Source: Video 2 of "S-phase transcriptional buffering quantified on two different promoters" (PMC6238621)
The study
The authors use human HEK293 cells with one integrated copy of a cyclin D1 (CCND1) gene, driven by either the CMV or the CCND1 promoter, to measure transcription before and after the gene is replicated. They test what trichostatin A (TSA), a histone deacetylase inhibitor, does to it.

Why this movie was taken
It follows transcription over time in one living cell treated with TSA (100 nM for living cells). The gene here is CMV-driven and already duplicated, so the cell carries two copies on sister chromatids. Its mRNA contains 24 MS2 repeats, bound by transiently expressed MS2 coat protein-GFP (green). Nascent mRNA on an active gene shows as a bright green dot; unbound GFP fusion gives a diffuse background. Cells were typically imaged in 3D, with the best-focus (brightest) plane shown for each time. Single panel; one frame every 10 min, from 30 to 140 min; the printed clock counts from TSA addition. No scale bar is visible in the frames supplied.

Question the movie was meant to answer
Does transcription from the duplicated genes change during TSA treatment, and if so, when and how quickly?

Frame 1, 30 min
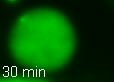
The CMV-driven CCND1 gene is being transcribed only weakly at this point, 30 min into TSA. RNA polymerase II copies the gene, and each MS2 cassette that emerges folds into stem-loops that gather MS2 coat protein-GFP, so the spot's brightness reports how many nascent transcripts sit at the locus. Initiation and elongation add to that number, while release of finished mRNA lowers it. Here one faint spot, barely above the unbound fusion protein, lies near the edge of what is probably the nucleus, where the fusion is concentrated.

The gene is already duplicated, yet I see one spot. Cohesin normally holds sister chromatids close, so both copies may be merged below the resolution, or only one may be active; this frame cannot separate these.

Doubling a gene need not double its output: cells can lower transcription per copy after replication, which is the buffering studied here. If histone deacetylation helps to hold the copies down, blocking deacetylases with TSA should let acetylation build up, open the chromatin and brighten the spot. TSA can also act indirectly, through other acetylated proteins or changed gene expression. Without a pre-drug frame, I cannot say whether this weak output is the untreated level, so it serves as the starting point.

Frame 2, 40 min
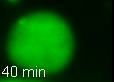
The duplicated CCND1 gene keeps transcribing at about the same low level through 40 min of TSA. A single faint spot persists at the same place near the nuclear edge, moving only as the whole nucleus shifts, and it stands out from the unbound MS2 coat protein-GFP no more clearly than before.

Nascent transcripts on genes like this generally stay for minutes before release, so the spot's survival probably means that polymerases are still initiating and replacing finished mRNAs, rather than the same transcripts lingering. Inputs and losses then roughly balance.

In other cells, TSA raises bulk histone acetylation within tens of minutes, so the drug has probably begun to act. If so, acetylation has either not yet built up enough at this promoter, or a later step such as polymerase recruitment or pause release still limits output. The slightly brighter diffuse signal concerns the free fusion protein or focus, not the gene's activity.

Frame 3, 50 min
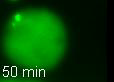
The duplicated CCND1 gene has sharply raised its output between 40 and 50 min of TSA. One spot near the nuclear edge now far outshines the unbound MS2 coat protein-GFP, and a second, fainter spot has appeared beside it. The diffuse pool is slightly dimmer, so the rise is not a general gain in fluorescence, though better focus may add to it.

The two spots are most likely the sister copies, now resolved and both active but unequal; a cluster of released mRNA is a less likely source of the fainter one. I cannot tell which copy made the earlier spot, or whether the other was silent or merged with it.

More nascent RNA means that initiation now outpaces release, or that release has slowed. The jump within one interval suggests a burst, probably once acetylation opened the promoter enough for polymerases to load in quick succession. The unequal output fits each copy firing independently, but a spontaneous burst unrelated to TSA could look the same, so persistence matters.

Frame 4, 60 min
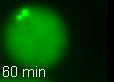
The second gene copy has now joined the first in strong transcription. Between 50 and 60 min of TSA the fainter spot brightens sharply, while its neighbour stays at least as bright; that one may be near the display limit, which would hide a further rise. The diffuse MS2 coat protein-GFP dims slightly, so nascent RNA is building up at the locus itself.

The pair shifts along the nuclear edge but keeps almost the same spacing, as expected of sister loci on linked chromatids, probably carried by a turn of the nucleus. A cluster of released mRNA would more likely disperse than brighten in place, so that alternative weakens.

The first copy's output has lasted at least two frames, so polymerases are probably still loading, although slow release could also hold RNA there. The staggered rise suggests that TSA makes both promoters more permissive while each copy fires by chance. Coincident spontaneous bursts remain possible without an untreated control.

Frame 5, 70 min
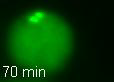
The two gene copies now transcribe at similarly high levels, because the weaker one has caught up with its sister between 60 and 70 min of TSA. If the copies kept their relative order as the pair moved along the nuclear edge, the formerly smaller spot has grown broader and at least as bright as its neighbour, which has held or slightly shrunk. Both are near the display limit, so their ranking is uncertain.

The locus has now stayed strongly active for three frames, which makes a single brief burst less likely and favours continued polymerase loading, though slowed release could also retain RNA. One copy gaining while the other does not suggests that each promoter still fires on its own schedule, probably in chromatin that acetylation has made more permissive.

The near-constant spacing still fits cohesin-linked sisters. The pair shifted further than the nucleus did, so the nucleus probably rotated, although chromatin movement within it could contribute.

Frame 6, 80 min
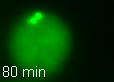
Both sister copies keep transcribing strongly at 80 min of TSA, and the high output that began by 50 min has now lasted four frames. The copy that had held or shrunk at 70 min now looks larger and about equal to its sister, so it has probably regained nascent RNA, though display saturation and focus limit that comparison. The signal between the two has filled in while their centres stay about as far apart, which suggests broader, brighter spots overlapping rather than the chromatids closing up.

If nascent RNAs on this gene turn over within minutes, output this persistent needs repeated initiation on both copies; retained transcripts remain the alternative. The diffuse MS2 coat protein-GFP is nearly unchanged, so enough free reporter remains visible to label new RNA. Activity may be nearing a plateau, perhaps because a step other than promoter opening now limits polymerase flow, but saturation could hide a further rise.

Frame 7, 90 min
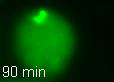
Both sister copies are still transcribing strongly at 90 min of TSA, and the nascent RNA at the locus has probably increased again. The dip between the two spots has almost vanished, leaving one bent, continuous bright body with a larger area near the display limit, while the diffuse MS2 coat protein-GFP is about as bright as before. The two main centres are not clearly closer, so brighter, overlapping spots explain the merger better than sister chromatids drawing together, although a turn in depth or a focus change could contribute. This weakens my suggestion of a plateau at 80 min.

The copy farther from the nuclear edge now has a short side extension. With only two gene copies present, this is probably not a third locus; newly released mRNA still nearby, or chromatin opened and spread by acetylation, are possible sources.

Five frames of high output favour continued polymerase loading on both copies. The locus moved with the nucleus, so its position near the edge is essentially unchanged.

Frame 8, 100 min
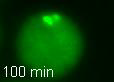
The two sister copies have become unequal again between 90 and 100 min of TSA. If they kept their arrangement as the locus shifted along the nuclear edge, the copy nearer the edge has lost nascent RNA: its signal above the unbound MS2 coat protein-GFP is down by about a quarter. It is now a dimmer spot, separated from its sister by a visible dip, while the inner copy stays near the display limit. Release has probably outpaced initiation on the weaker copy, as when a promoter pauses between bursts. The diffuse MS2 coat protein-GFP dims only by about a tenth, so bleaching or focus alone is unlikely to explain the loss, although that copy may have moved out of the best plane.

One copy falling while the other stays high supports independent firing, even with TSA acting on both. The inner copy's side extension has become a bright lobe, which makes dispersing released mRNA less likely and favours RNA held along opened chromatin. The two lobes could instead be the sisters, with the dimmer spot an RNA cluster. The gain on the inner side offsets the loss, so the summed signal at the locus is about the same as at 90 min, although saturation hides the inner copy's true level.

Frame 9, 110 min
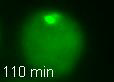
Nascent RNA has become concentrated in one strong body by 110 min of TSA, while the weaker gene copy declines further without shutting down. The spot nearer the nuclear edge has lost roughly another sixth of its signal above the unbound MS2 coat protein-GFP and is now a shoulder on a compact body near the display limit. Blur from that body may inflate the shoulder, so the true loss could be larger. Release has probably outpaced initiation on this copy for a second interval, as when a promoter fires less often.

The strong body has broadened and brightened, and the summed signal at the locus has held or risen slightly since 100 min, even though the diffuse MS2 coat protein-GFP dims by about a tenth. The fading of one apparent copy has therefore not lowered the output of the locus as a whole, which remains as high as at 90 min; saturation could hide a further gain.

The inner copy's two lobes have fused into one body, so the spread-chromatin explanation I favoured at 100 min is less secure. They may instead be the sisters, now overlapping, with the fading shoulder a dispersing RNA cluster. A turn of the nucleus or a different best plane could also hide part of the weaker copy.

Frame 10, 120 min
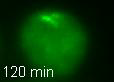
Transcription at the locus has dropped sharply between 110 and 120 min of TSA, and this time the strong copy is the one losing nascent RNA. Its compact, near-saturated spot has become a thinner, dimmer streak, brightest at one end and trailing into the nucleus. The diffuse MS2 coat protein-GFP is little changed, so lack of free reporter or bleaching is an unlikely cause, though a poorer focal plane could contribute. Release has probably outpaced new initiation here too, so high output seems not to be sustained even with TSA present.

The weaker copy's faint remnant persists near the nuclear edge, apart from the streak. With only two gene copies, the remnant and both ends of the streak cannot all be separate loci. The tail may be released mRNA moving away, or RNA along extended chromatin; alternatively, the streak's ends are the sisters and the remnant is RNA. Locus movement during imaging could also stretch the signal. Output still appears above that at 30–40 min.

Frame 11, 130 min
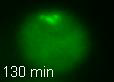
Transcription at the locus continues at an intermediate level at 130 min of TSA, with the nascent RNA redistributed rather than increased. The peak is slightly dimmer than at 120 min, and the brightest part has moved from the outer end of the streak to its middle. The tail that reached into the nucleus has shortened, as expected if it was released mRNA diffusing away, although locus movement or folding of extended chromatin could also do this.

The faint remnant near the nuclear edge has brightened by about a fifth and now joins the main signal. A dispersing RNA cluster should keep fading, so this weakens the alternative I raised at 110 min and suggests that the weaker copy is loading polymerases more often again. The gain is modest, so a changed focal plane or overlap with the main signal could contribute.

The diffuse MS2 coat protein-GFP is slightly dimmer, so part of the lower peak may be bleaching or focus. Output still exceeds that at 30–40 min. The summed signal is roughly at its 60 min level, but that of 70–110 min has not returned.

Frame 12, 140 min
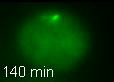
Transcription is now concentrated at one compact site, with most of the surrounding nascent RNA gone between 130 and 140 min of TSA. The spot's peak is brighter than at 130 min, but the broad, bent signal has shrunk: the middle has dimmed, and one arm is now only a faint haze along the nuclear edge. The summed signal has roughly halved, so total output has probably fallen even as one copy loads more polymerases. Sharper focus or compaction of the locus could also raise the peak. The diffuse MS2 coat protein-GFP is slightly dimmer, so more free reporter does not explain it.

The bright spot lies where the weaker copy's remnant brightened at 130 min, and the nucleus has barely moved. This supports the restart I suggested then: the formerly weaker copy probably now dominates while its sister declines. The stronger copy could instead have shifted there, or the sisters may overlap, so the identity remains unproven.

Overall, output jumped between 40 and 50 min, involved both copies by 60–70 min and stayed high in total until about 110 min, although unevenly from 100 min. It then fell, while remaining above the start. This fits TSA relieving repression while each copy still bursts independently, but one cell without an untreated control cannot prove it.

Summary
RNA polymerase II copies a CMV-driven CCND1 gene carried on two sister chromatids, and MS2 coat protein-GFP binds the emerging RNA. Each spot therefore reports the balance between transcript synthesis and release. TSA blocks histone deacetylases, so rising acetylation could relieve repression of the replicated copies, although acetylation was not imaged here.

At 30–40 min the locus made little RNA, with one faint spot near the nuclear edge. Its output jumped between 40 and 50 min, when a second spot also appeared, most likely the other sister. By 60–70 min both were strongly active, and by 90 min their signals had merged into one broad, bright body. From 100 min activity became uneven: one apparent copy faded through 120 min, but the other stayed strong, so the summed signal remained high to 110 min. The strong copy weakened by 120 min, and total signal fell by about a third. The fading site brightened again at 130 and 140 min, when one compact spot remained there and total signal had roughly halved again, still above the start. Continued polymerase loading with independent bursting of each copy probably explains this course, but slow RNA release could contribute.

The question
The movie answers this partly. Transcription from the duplicated genes clearly changes during TSA treatment: it is weak at 30–40 min, rises within one 10 min interval by 50 min, and involves both apparent copies by 60–70 min. Total signal stays high to about 110 min, although the copies become unequal from 100 min, then falls through 140 min. The 30, 50, 60, 90, 110, 120 and 140 min frames show this course. The diffuse coat protein dims while the spots brighten, so a general fluorescence gain cannot explain the rise.

TSA as the cause remains unproven, because this is one cell without pre-drug or untreated frames. The study's other two movies are also TSA-treated: one shows duplicated genes going from one spot to two from about 29 min, the other a single gene brightening to a maximum around 93–105 min and then dimming. They support rises during TSA but are not untreated controls, and the single gene's later dimming shows that a decline need not involve a second copy. Saturation, focus and 10 min sampling limit the size and exact speed of the change.

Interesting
First, the sister copies seem to rise and fall at different times despite sharing one nucleus and drug, and may exchange dominance by 140 min. TSA may make bursting more likely without synchronising it. In other work, separate copies of a gene fired independently in G1 (PMC4801054), whereas transgenes on sister chromatids could also pulse together (PMC3351450). I am moderately confident, since the copies cannot be followed reliably after 100 min. Labelling the DNA locus and imaging faster in 3D, with and without TSA, would test this.

Second, the locus reaches high output while staying near the nuclear edge in the image. Deacetylases help to silence a lamina-bound gene cluster in fly cells (PMC3511463), so TSA might relieve repression there without moving the gene inward. Confidence is low, because no envelope marker is present. A lamin label and 3D distance measurements would test this.

Third, the RNA signal forms lobes and a streak at 90–130 min, whereas the single gene in the companion movie stays one compact spot. This could be extended chromatin, resolved sisters or retained transcripts; confidence in any one is low. Combining a DNA label with an initiation or elongation inhibitor would separate the gene's shape from lingering RNA.

